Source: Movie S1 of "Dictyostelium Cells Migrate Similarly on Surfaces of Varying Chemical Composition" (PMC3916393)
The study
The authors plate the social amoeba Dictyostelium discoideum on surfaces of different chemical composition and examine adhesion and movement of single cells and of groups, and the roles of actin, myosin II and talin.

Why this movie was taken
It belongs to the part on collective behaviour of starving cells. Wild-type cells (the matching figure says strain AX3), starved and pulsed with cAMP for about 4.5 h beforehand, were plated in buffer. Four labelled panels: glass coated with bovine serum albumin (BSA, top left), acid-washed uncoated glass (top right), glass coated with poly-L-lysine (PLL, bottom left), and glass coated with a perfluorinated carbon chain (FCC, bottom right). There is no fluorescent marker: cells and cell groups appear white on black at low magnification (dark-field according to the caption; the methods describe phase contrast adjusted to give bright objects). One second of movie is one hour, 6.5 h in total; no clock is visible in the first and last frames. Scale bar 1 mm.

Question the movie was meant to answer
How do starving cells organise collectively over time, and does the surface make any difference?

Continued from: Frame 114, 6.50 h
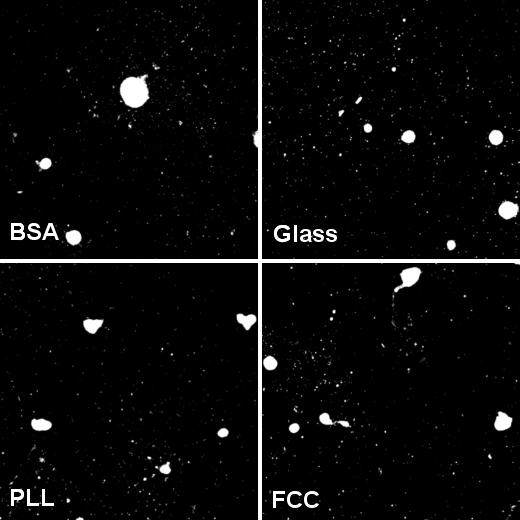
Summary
Starving Dictyostelium cells aggregate by secreting and relaying cAMP, crawling toward its source and sticking together; that mechanism is known from other work, and the movie shows only its outcome. Cells on BSA formed radial chains around an existing clump by 0.12 h and a branched stream network by 0.29-0.86 h. The mound then drew in or shed its arms, regained a long stream at 3.28 h, and was nearly round and about 0.22 mm wide by 6.50 h. Cells on glass aligned from 0.12-0.17 h, and the aligned zone spread outward several times faster than cells crawl, as expected of a relayed signal. They repeatedly broke, rebuilt and redirected their streams, and larger aggregates took cells from smaller ones; five compact aggregates remained, the largest about 0.13 mm wide. FCC cells made short, brief threads by 0.40-0.58 h and a longer chain at 0.86 h, coarsened into clusters, and were still streaming and fusing at 6.50 h. PLL cells stayed mostly dispersed beyond 1.6 h, although one small branched cluster formed by about 1 h; they clumped by 3.28 h, then fused with only small, short-lived chains. Throughout, recruitment competed with break-up, probably reflecting shifting cAMP guidance and reversible adhesion.

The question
The movie answers this partly. It clearly shows how the cells organise: dispersed cells (0.00 h) form streams or clumps, then a few compact aggregates (6.50 h) on all four surfaces. Timing and route differ. At 0.86 h, BSA and glass have extensive streams, FCC has one longer chain and PLL none; at 3.28 h, BSA has a large mound while PLL and FCC still have many small groups. The surface is therefore not decisive for whether cells aggregate, but is associated with how they do so. Low density is a poor explanation for FCC, whose cells covered about 20% of the field by 0.3 h, like BSA, yet lagged; PLL cells covered only about 8%, so density remains a rival there. Late settling remains possible for both, and each surface has one field. For PLL, other work reports strong adhesion that hinders migration, weaker and slower cAMP pulses, and tiny clusters instead of streams (PMC4938087), which fits this movie. Times follow the labels; the file continues past 6.50 h, so if its full length spans 6.5 h they are about 13% too late, without changing the order.

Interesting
1. Aggregates and streams are reversible. On glass, compact clumps became streams (1.61 h), and rounded aggregates grew transient spikes (3.28 h). Cell-cell adhesion or cAMP guidance may fluctuate. The reversals are clear; the cause is uncertain. Image single cells with a cAMP reporter, and compare adhesion mutants.

2. Streams broke near their centre, yet some detached pieces followed and rejoined (BSA, 0.69-0.86 h; FCC, by about 6.50 h). On glass a chain changed owner, leaving a small aggregate for a larger one (4.08 h). Guidance may outlast physical connection. I am moderately confident. Cut streams by laser, with and without uniform cAMP to mask the gradient.

3. Fused PLL masses rounded slowly. Pairs on glass (2.13-2.42 h) and FCC (4.3-4.5 h) became nearly round in about 15 minutes, whereas PLL masses took about 40 minutes to more than 2 hours and several were still uneven at 6.50 h. Strong substrate adhesion may slow cortical tension and cohesion, but some PLL masses joined more clumps and kept gaining cells, so my confidence is low to moderate. Match starting density and clump size, measure detachment force, and compare talin and myosin II mutants.

